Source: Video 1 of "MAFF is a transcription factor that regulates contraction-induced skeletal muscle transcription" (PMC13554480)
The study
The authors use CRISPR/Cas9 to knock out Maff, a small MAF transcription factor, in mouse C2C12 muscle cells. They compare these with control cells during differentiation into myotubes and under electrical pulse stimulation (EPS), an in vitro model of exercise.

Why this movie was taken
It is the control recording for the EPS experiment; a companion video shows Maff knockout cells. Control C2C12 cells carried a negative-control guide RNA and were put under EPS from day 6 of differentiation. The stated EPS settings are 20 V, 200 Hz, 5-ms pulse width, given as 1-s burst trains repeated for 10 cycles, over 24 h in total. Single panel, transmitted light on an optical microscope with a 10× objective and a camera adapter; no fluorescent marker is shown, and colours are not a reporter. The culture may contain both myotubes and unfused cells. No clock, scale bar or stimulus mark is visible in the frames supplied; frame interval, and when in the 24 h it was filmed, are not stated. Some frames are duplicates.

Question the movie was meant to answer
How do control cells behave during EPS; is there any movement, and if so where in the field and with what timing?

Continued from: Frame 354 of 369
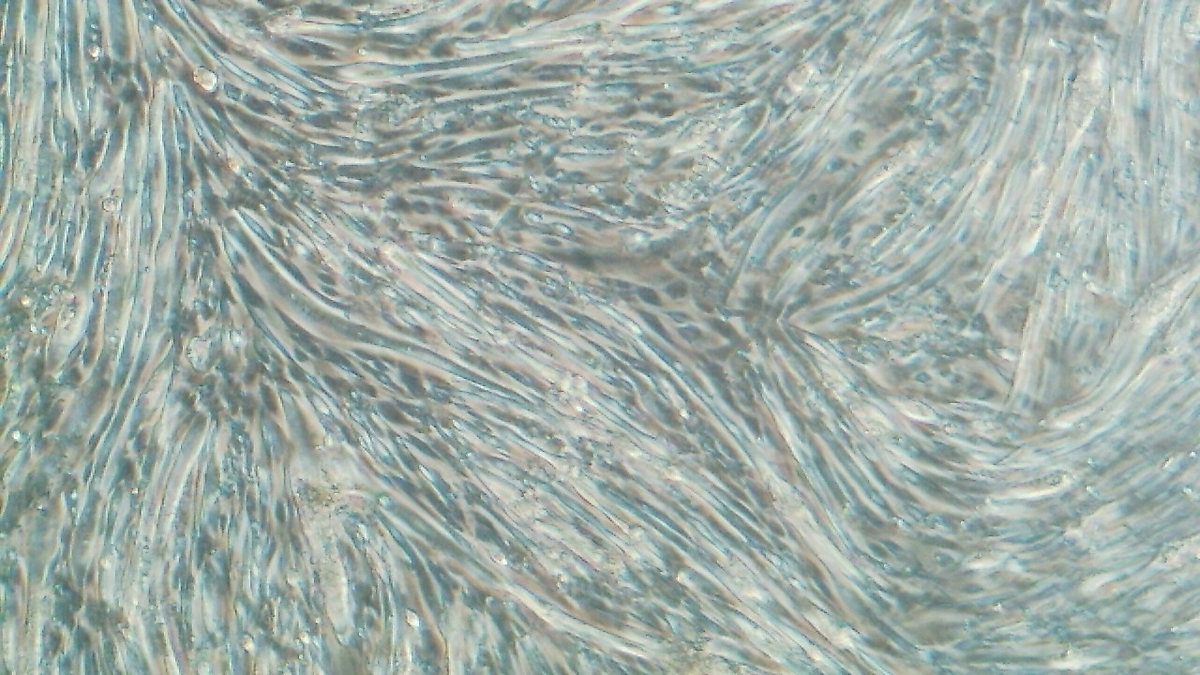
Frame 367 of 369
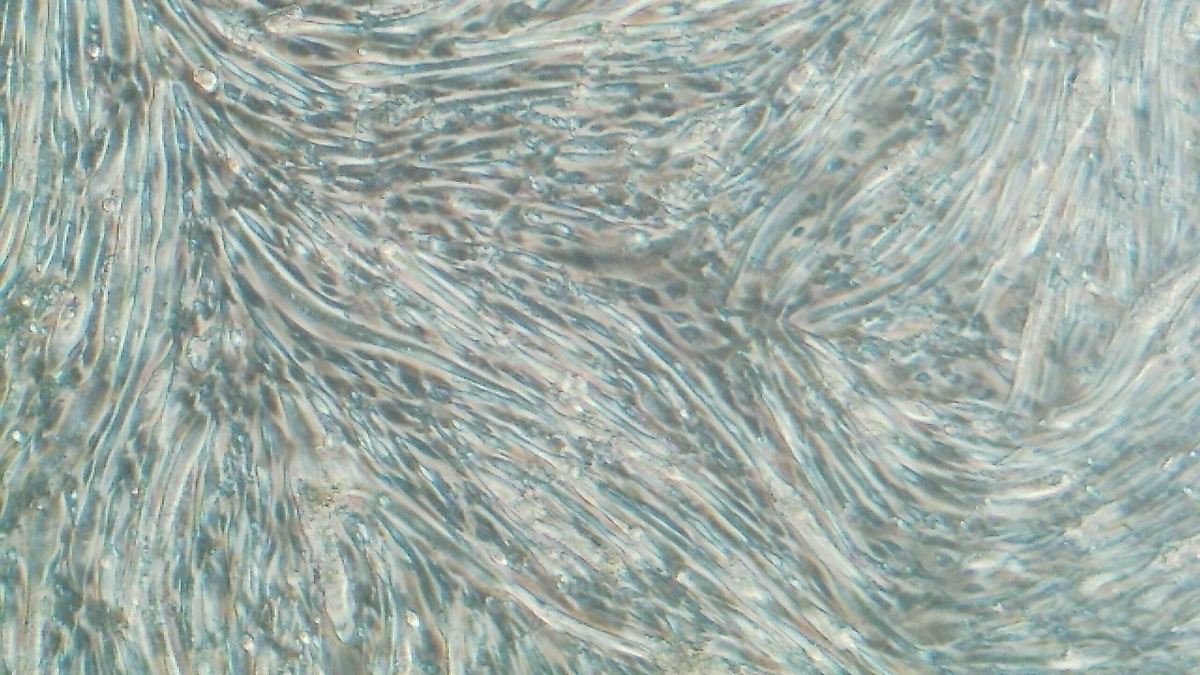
The control myotubes finish their last recorded contraction. The bundles are short through frame 364. From frame 359 the pale myotube below the granular clump is strongly drawn up toward the clump, again one image update after the bundles moved. By frame 365 the diagonal bundle and the myotubes beyond the junction are back near rest, and the pale myotube has recovered most of its length but not all.

Movement can therefore be placed and timed. It lies in scattered myotubes of several bundles, largest in the pale one, and recurs about every 40 frames with a rest of roughly two thirds of each cycle. The junction cells and the rounded bodies stay still. The pale myotube's resting position has also crept slightly toward the clump over the recording, perhaps because it does not fully relengthen between beats or because its lower attachment slowly gives. Calcium imaging with a stimulus mark would show how much of its delay lies in calcium release and how much in mechanics.

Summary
Differentiated C2C12 myotubes shorten when depolarisation opens sarcoplasmic calcium channels and calcium lets myosin pull on actin; SERCA then restores rest. These control cells form aligned bundles with probably unfused cells at the junctions, and a scattered subset of the myotubes contracts rhythmically and in step throughout the recording.

The clip opens during one contraction, which ends by frame 6. New ones begin near frames 32, 70, 115, 154, 192, 231, 276, 314 and 352, a period of about 40 frames, or 1.3–1.6 s at a guessed 25–30 frames per second. The image updates only about every six frames, so single onsets are uncertain by that much. Lining up all beats gives one smooth curve: shortening rises over about 6 frames, falls over about 8–10, and is followed by rest for roughly two thirds of the cycle. At the peak about 8% of the field moves measurably, mostly along the cell axes. The largest movement is in a pale myotube below the granular clump, whose lower part is drawn toward the clump by about a tenth of its visible length; other myotubes move about a tenth to a quarter as far. Junction cells and rounded bodies stay still.

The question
The movie answers it. Control cells move during this recording: in the middle and lower half of the central diagonal bundle, at the top of the vertical bundle, in several bundles beyond the polygonal-cell junction, and most strongly in the pale myotube. Most of the remaining sheet shows no clear displacement. Frames 31–41, 113–115, 154–168 and 273–290 show it best. Image refreshing does not explain it, because shortening begins before each refresh. In the companion Maff-knockout recording beats of the same period fall at other phases of the refresh.

The same 40-frame period in two separate cultures supports pacing by the pulses, but no stimulus mark proves it. In other C2C12 cultures contractions kept step with electrical pulses, while only a few myotubes beat unstimulated (PMC3534077). The knockout field moves over a smaller area, about 4%, and less far; one field per genotype cannot show that this is due to Maff.

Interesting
1. The pale myotube lags. In beats sampled early (frames 32, 154, 192, 314 and 352) the bundles are short while it has barely moved, and it is still short as they relax. The delay in peak is a few frames, perhaps 0.1 s. I am confident of the order and unsure of the cause: slower calcium handling or a compliant attachment. Fast calcium imaging of this cell and its neighbours would separate them.

2. Each contraction lasts about a third of the cycle, shorter than a 1-s burst at the guessed frame rate. The myotubes may respond mainly to the start of a burst, since 5-ms pulses at 200 Hz leave no gap. This is tentative until the frame rate is known. A stimulus mark, faster recording, and tetrodotoxin or blebbistatin would test it.

3. Only some myotubes contract, in several orientations, so orientation alone does not select them. More mature sarcomeres are a likely reason. Staining α-actinin and myosin heavy chain in the same field would show it.

4. The pale myotube's resting position creeps toward the clump over the clip by roughly a third of one beat's movement, perhaps from incomplete relengthening. A longer recording with the pulses switched off would show whether it recovers.

